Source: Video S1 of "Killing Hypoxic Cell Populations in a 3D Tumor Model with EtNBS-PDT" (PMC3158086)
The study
The authors grow OVCAR-5 human ovarian cancer cells on a Matrigel bed, where they form multicellular nodules of varied size that model avascular metastases. They test photodynamic therapy, in which a light-activated drug (photosensitizer) is taken up and then illuminated, using the small cationic dye EtNBS.

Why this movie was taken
It follows the drug during the incubation step, before any therapeutic illumination. Living day 13 nodules are incubated with EtNBS (500 nM in the matching figure) and imaged by time-lapse confocal microscopy on an inverted microscope with a temperature-controlled chamber. The signal is EtNBS fluorescence, shown in what appears to be a false-colour scale from black through red and yellow to white (brighter is more signal). Single panel; field 1.23 mm × 1.23 mm. The printed clock appears to be hours:minutes, 00:15 to 04:30; 18 frames, so about 15 min apart. Scattering of excitation and emitted light lowers the apparent signal at the centre of large nodules.

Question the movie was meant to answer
How is EtNBS fluorescence distributed in nodules of different sizes during incubation, and does this change with time?

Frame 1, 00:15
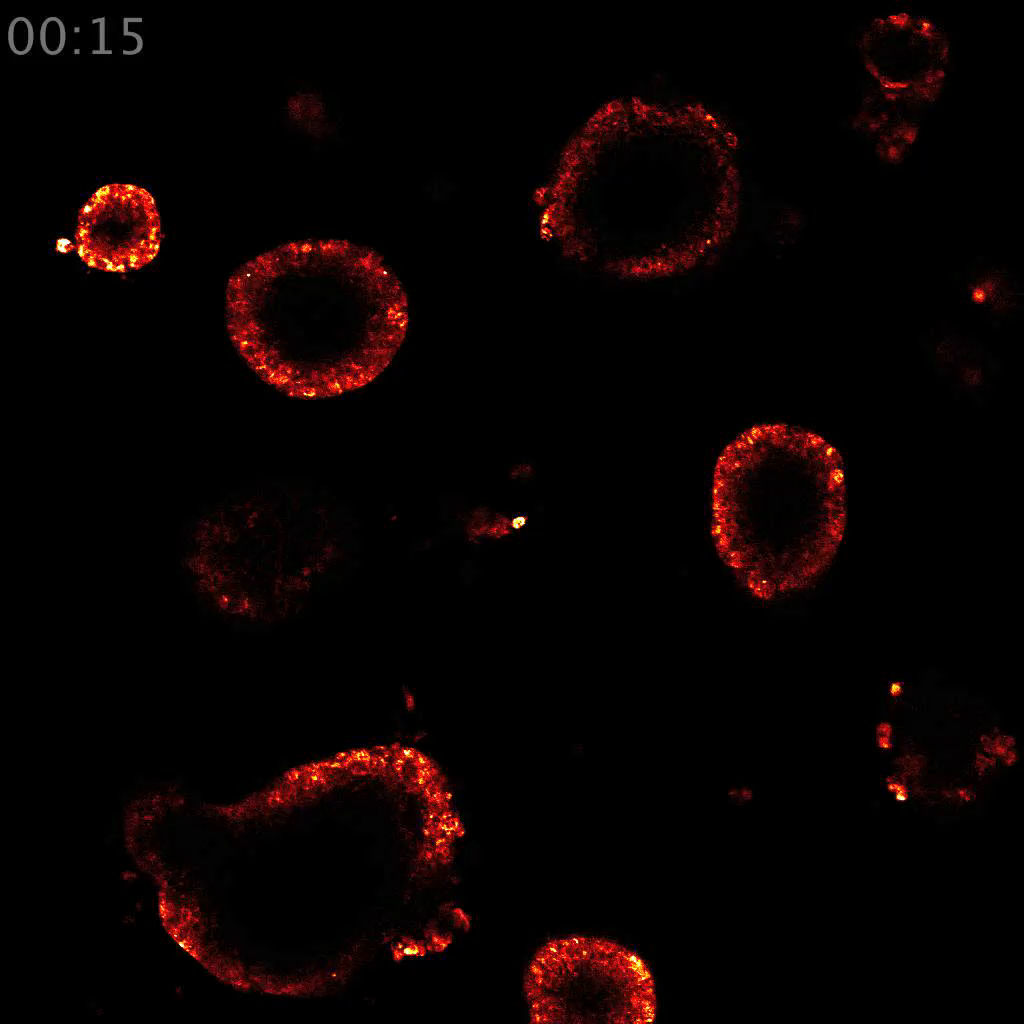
These OVCAR-5 ovarian cancer cells have grown into avascular nodules, from isolated cells and small clusters to masses roughly 400 µm across. With no vessels, everything a core cell receives must diffuse in past the outer cells, which consume oxygen and nutrients first; OVCAR-5 nodules of similar age are reported to have hypoxic, acidic cores (PMC5043181). EtNBS, a small lipophilic cation, has to take the same route. It can cross membranes, but in other cells it collects mainly in lysosomes (PMC9965410), so outer cells may hold it back. The movie asks whether the dye eventually reaches the core, and how nodule size affects this.

At 00:15 the outer cells have already taken up EtNBS, while the medium stays nearly dark, so the cells are concentrating the dye. Their grainy, punctate signal fits storage in vesicles, though organelles cannot be identified at this scale. Every well-sectioned nodule has a labelled rim around a dark core: in mid-sized and large nodules the signal falls to half about 30–35 µm in, a few cell layers. Even the intensely labelled nodule of roughly 100 µm has a dim centre about half its width, and so does the nodule of about 145 µm cut by the field edge. Incomplete penetration probably contributes, but scattering also dims large cores, so darkness alone does not prove absence. One isolated cell is very bright, perhaps from full exposure or damaged membranes.

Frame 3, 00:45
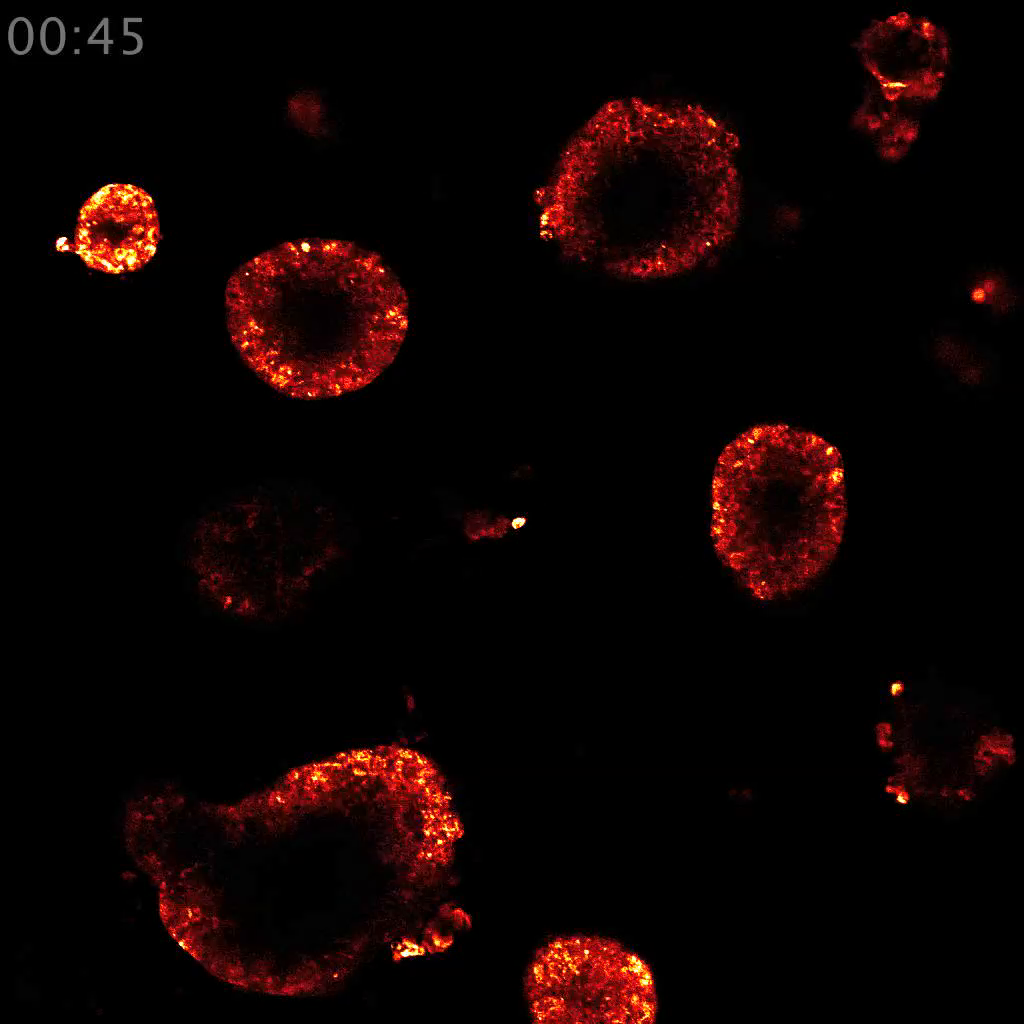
EtNBS is moving inward through the nodules, cell layer by cell layer. In the oval nodule, the rounder nodule about 220 µm across and its slightly larger neighbour, the labelled edge has advanced by about 20 µm in 30 min; the oval nodule's dark core has shrunk from roughly 105 to 65 µm across. Scattering should not change much in that time, so the earlier dark cores partly reflected dye that had not yet arrived.

A free molecule this small would cross such a distance in well under a few minutes, so the slow front suggests cells repeatedly bind or store the dye and release only part of it. Outer layers brighten by only about a tenth to a sixth in the oval and rounder nodules, so they are probably nearing equilibrium with the medium and letting more dye pass inward. The slightly larger neighbour's outer layers, dimmer at the start, gain about 40%, so they are still loading.

Size sets much of the timing: the nodules near 100–150 µm, which had dim centres 30 min ago, are now labelled almost throughout, while the largest keeps a broad dark core, where longer paths and scattering both contribute. The brightest isolated cell changes little, consistent with early loading, but most loose clusters brighten clearly, so exposure to the medium alone does not mean instant loading.

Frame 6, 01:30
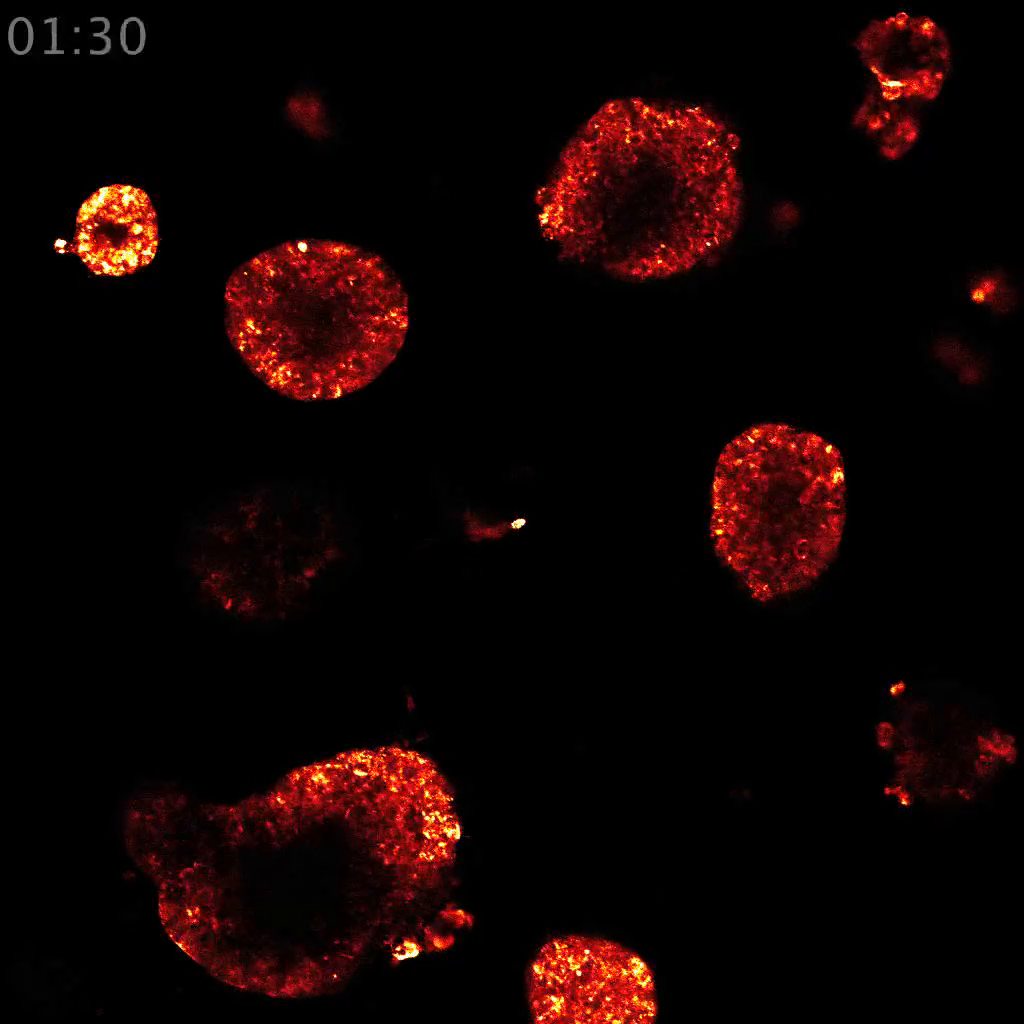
EtNBS has now reached core cells in the mid-sized nodules. The oval nodule is labelled throughout, though its core is still less than half as bright as its outer layers, and the rounder nodule, about 220 µm across, has gradually gained a faint signal across its formerly dark centre. Its slightly larger neighbour keeps a smaller, dim core with scattered grains of signal, suggesting that deep cells are storing dye too. The outer layers brighten little meanwhile, as expected if they are near saturation and pass dye inward. The remaining centre-to-edge gradient may be incomplete loading, scattering or both.

The largest nodule still has a dark core, but dye has advanced unevenly, going deepest in its most convex lobe. Cells there may receive dye from several sides, or be more loosely packed.

The intensely labelled 100 µm nodule keeps a small dim centre. It looks dark mainly against very bright neighbours: its signal has risen since 00:15 and is close to that of the rounder nodule's faint core. Yet it holds only about an eighth of the signal of cells a few tens of micrometres away, a steep drop for so short a path. It may be filling late, or be a lumen, debris or cells that bind little dye.

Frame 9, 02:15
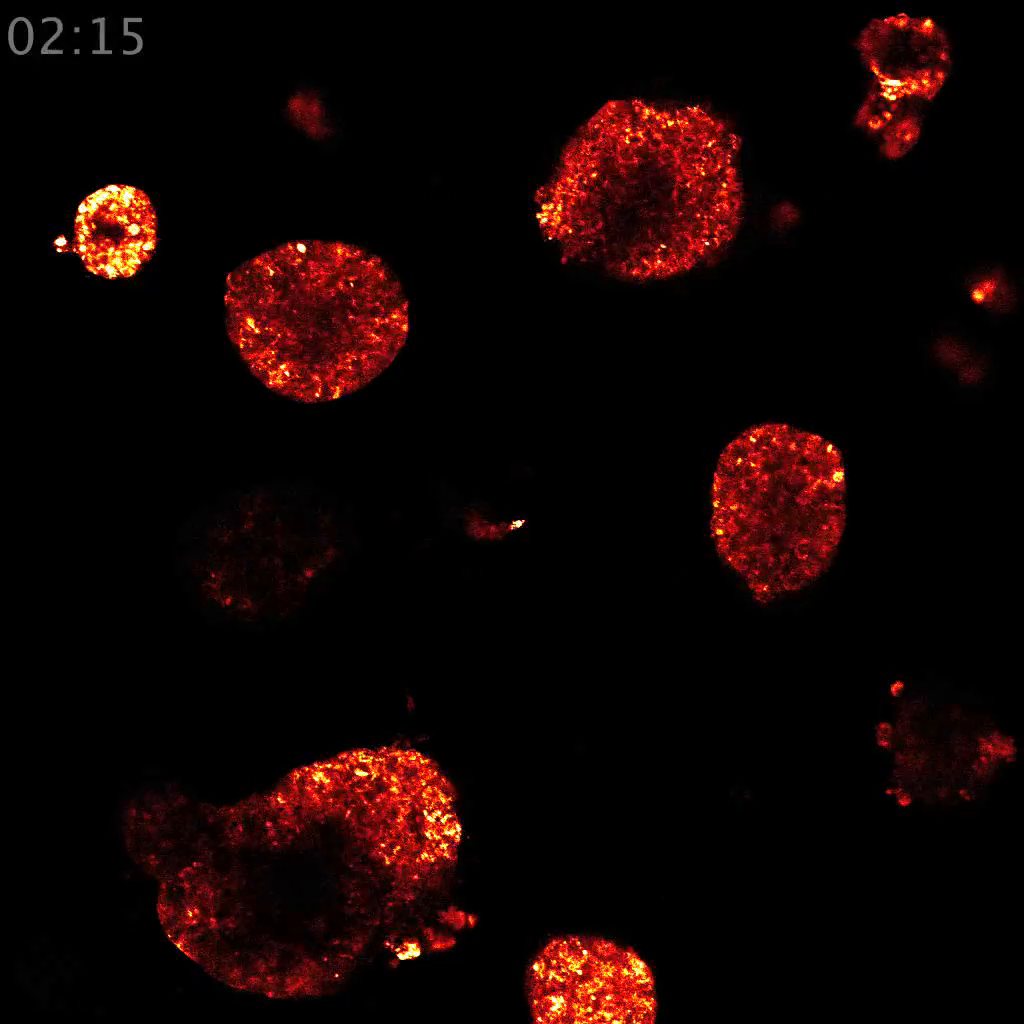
EtNBS is still working its way into the deepest cells, and most of the change is now in the cores. The centre of the rounder 220 µm nodule has risen from roughly a quarter to half the signal of its outer layers. The oval nodule, although labelled throughout earlier, also keeps loading: its core is about 40% brighter. The slightly larger neighbour has gained grainy signal around and into its dim core. In the largest nodule the dark core has shrunk, mainly as faint, speckled signal spreads into the cells beneath it.

The nodule of about 145 µm has gone further, its once dim core now slightly brighter than the layers around it. Scattering would do the opposite, so its inner cells probably hold at least as much dye. EtNBS is reported to follow pH gradients into acidic tumour regions (PMC5043181), which could favour such a core, but pH is not reported here.

Outer layers of the oval, rounder and largest nodules have not brightened, and parts look slightly dimmer. They are therefore probably near balance with the medium, with further dye passing inward. The very bright isolated cell is also shrinking and fading; local release, bleaching or a small focus shift could explain this dimming.

The 100 µm nodule's dim centre is a little smaller but still stands out, so slow filling and a lumen or poorly binding material all remain possible.

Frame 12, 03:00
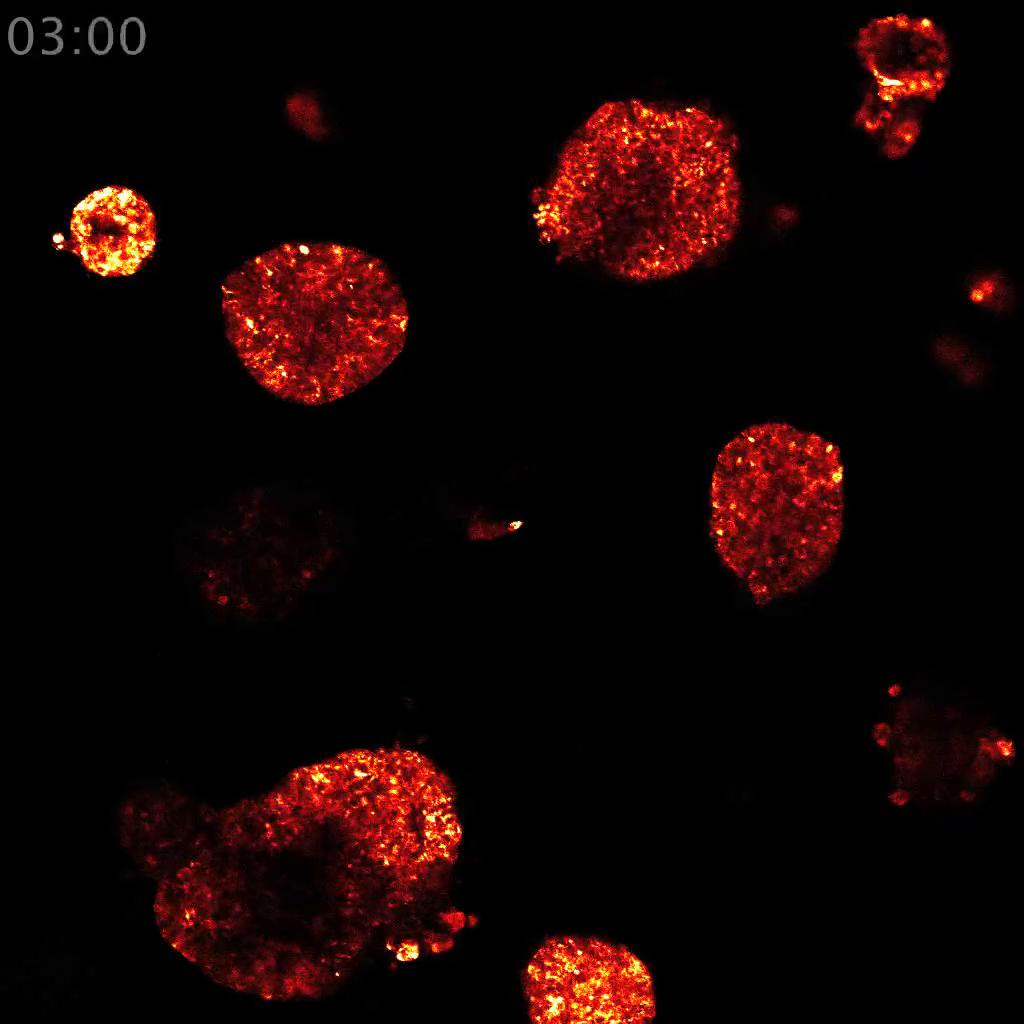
EtNBS is still accumulating in deep cells at close to its earlier pace, while the outer layers stay level, so the gradient across each nodule keeps flattening. The rounder 220 µm nodule's centre has reached about two-thirds of the signal in its outer layers, and the oval nodule's core gains by about another quarter. The larger neighbour gains most, with grainy signal around and within its core, leaving a dim, off-centre patch. The bright spots of the outer layers have largely kept their places meanwhile, so dye is probably moving between largely stationary cells, rather than labelled cells migrating inward.

The nodule of about 145 µm is now clearly brighter inside than in its outer layers, strengthening the case that inner cells can hold more dye than outer ones. The largest nodule gains faint signal around and within its core but keeps a dark middle. Dye there has further to travel through cells that bind it, and scattering hides more of what arrives, so this frame cannot show how much those cells hold.

The 100 µm nodule's dim centre has become smaller and more slit-like. Dye filling the cells around it would do this, and so would a deformable lumen or a small focus shift.

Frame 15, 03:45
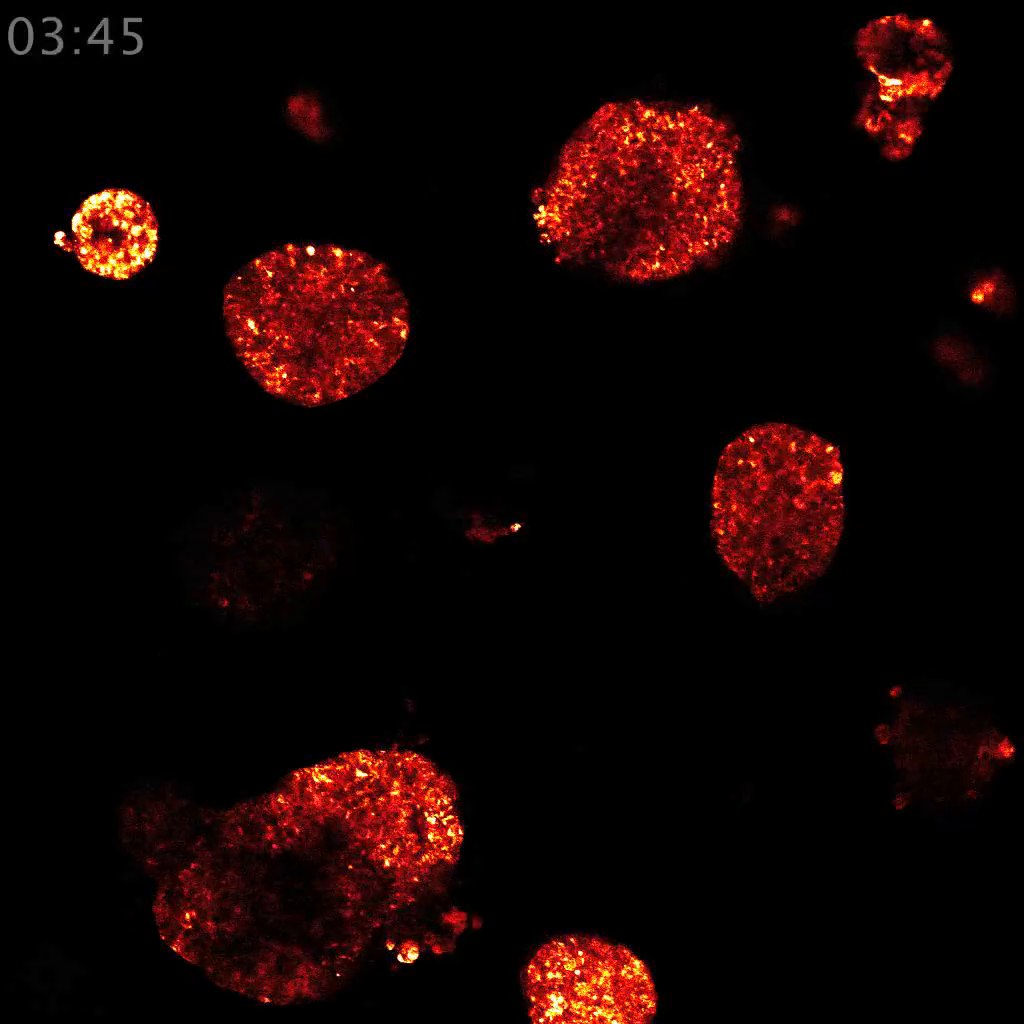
EtNBS loading is now levelling off: total signal in the oval and rounder 220 µm nodules changes little, so entry probably almost balances release over the whole section. Dye is still being redistributed inward, however. The rounder nodule's core gains about 12% and its larger neighbour's about 17%, as faint grains in its dim, off-centre patch, both less than before; the oval nodule's core gains a few per cent while its outer layers dim by about a tenth. The largest nodule's dark core brightens only faintly, with little inward advance. Its deep cells may be filling slowly, hold less dye, or be hidden by scattering.

Several structures dim together around 03:15–03:45, including two faint nodules probably cut near their edges, loose cells and the oval nodule's outer layers, so slight focus drift is likelier than dye loss, and it may hide part of the gain in the cores. The very bright isolated cell has kept fading and shrinking over a longer time, so focus need not be its only cause.

The 100 µm nodule's dim centre is partly filled, leaving a small, rounder dark spot. Its shape is too changeable to identify a lumen, and continuing shrinkage fits slow filling around a poorly labelled pocket. Loosely attached cells beside it and in the attached cluster have shifted or changed shape, while the compact nodules hold their form, suggesting the loose cells are less constrained by neighbours.

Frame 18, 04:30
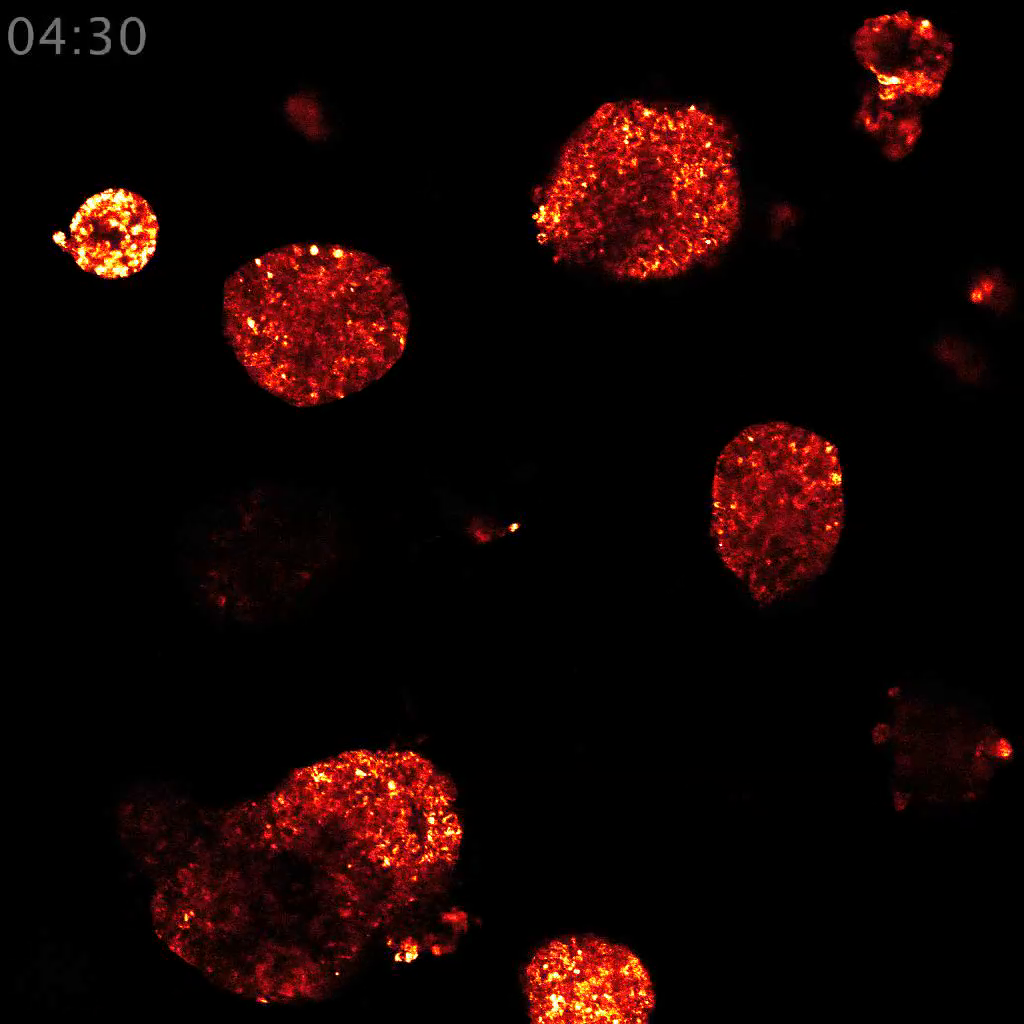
EtNBS uptake and release look nearly balanced across whole sections of the mid-sized nodules, but their deepest cells are still slowly gaining dye. Cores of the oval and rounder nodules and the larger neighbour brighten by another 11–14%, while their outer layers stay nearly level. The oval nodule's core now about matches its outer layers, the rounder one's reaches nearly nine-tenths and the larger neighbour's about four-fifths, with a shallow, grainy dip. Individual bright spots in the outer layers still change, so local storage or cell shape can shift while the total holds.

The largest nodule is still filling: its core gains about a quarter, frame after frame, as faint grains spread inward and break up its dark middle. It remains dimmer than its outer layers, so slow filling and scattering both remain possible. The nodule of about 145 µm stays brighter inside than at its edge. The 100 µm nodule keeps a small dim pocket that has hardly brightened at its darkest point, which favours a lumen or poorly binding material at its centre after the surrounding cells have filled.

Over four hours, then, dye moved from rim to core, with size setting much of the timing. Fluorescence shows where dye accumulated, not how well those cells would be killed by light; oxygen, probably scarce in large cores, could matter, although EtNBS is reported to keep killing even in severe hypoxia (PMC5043181).

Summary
OVCAR-5 nodules have no vessels, so EtNBS must reach core cells by passing through the outer layers, which bind and store it. At 00:15 outer cells had already concentrated dye well above the dark medium, with signal falling to half about 30–35 µm in and a dim core even in the roughly 100 µm nodule. By 00:45 the labelled edge had moved about 20 µm inward. By 01:30 dye had reached the centres of the oval and rounder mid-sized nodules, faintly at first, and from 02:15 most further gain was in the cores while outer layers stayed level or dimmed slightly. Total signal in these nodules levelled off by 03:45, but cores kept gaining to 04:30. The largest nodule was still filling then, with a smaller, dim core.

The front was slower than free diffusion of so small a molecule, so cells probably take up dye reversibly, with inner layers filling as outer ones near balance with the medium. The grainy signal fits the lysosomal storage reported for EtNBS in other cells (PMC9965410), but this movie cannot identify the compartment.

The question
EtNBS distribution changed with time, and nodule size set much of the timing. It began as a peripheral rim in every well-sectioned nodule (00:15). The nodules of roughly 100–145 µm were labelled almost throughout by 00:45. The mid-sized nodules were labelled to their centres by 01:30–02:15, but their cores reached only about half the outer signal by 02:15 and about 0.8 to 1 times it by 04:30. The roughly 400 µm nodule gained signal inward to the end but stayed dim at its centre.

The movie answers clearly that dye penetrates over hours, and that early dark cores were largely unfilled in the mid-sized nodules. It answers only partly for final distribution: scattering dims large cores, loading was not finished in the deepest cells, and slight focus drift affects some late frames. Few nodules are present, and each is seen in one plane.

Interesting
1. The nodule of about 145 µm, cut by the field edge, reverses its gradient: its core, dim at 00:15, is slightly brighter than its outer layers by 02:15 and clearly so by 03:00. Scattering cannot make a core brighter, so inner cells probably hold more dye, perhaps because acidic cores trap it, as reported for EtNBS (PMC5043181). I am confident of the reversal but not of its cause, since it is one nodule. A pH reporter and whole-nodule z-stacks would test this.

2. Two small nodules, the intensely labelled one and the one joined to a cell cluster, keep dark pockets that shrink as surrounding cells fill. The darkest point hardly brightens after about 01:30 in the cluster's nodule, or after 03:00 in the other. Slow filling explains the shrinkage; a lumen, or dead material that binds little dye, may explain what remains. Confidence is moderate. Z-stacks with actin, nuclear and viability stains would test this.

3. The intensely labelled small nodule has brighter outer cells than the larger nodules throughout. Its cells may have more acidic vesicles or higher membrane potential, or export less dye. Confidence is low, because section depth also matters. Lysosomal and mitochondrial markers, or dissociating nodules for flow cytometry, would help.

4. A bright band persists where the small nodule meets its attached cluster, strengthening quickly to 00:45 and more slowly to about 02:15. It could mark stressed or dying cells, or closely packed membranes. I am confident it persists, but not of its cause. Death and junction markers, imaged in three dimensions, would distinguish these.

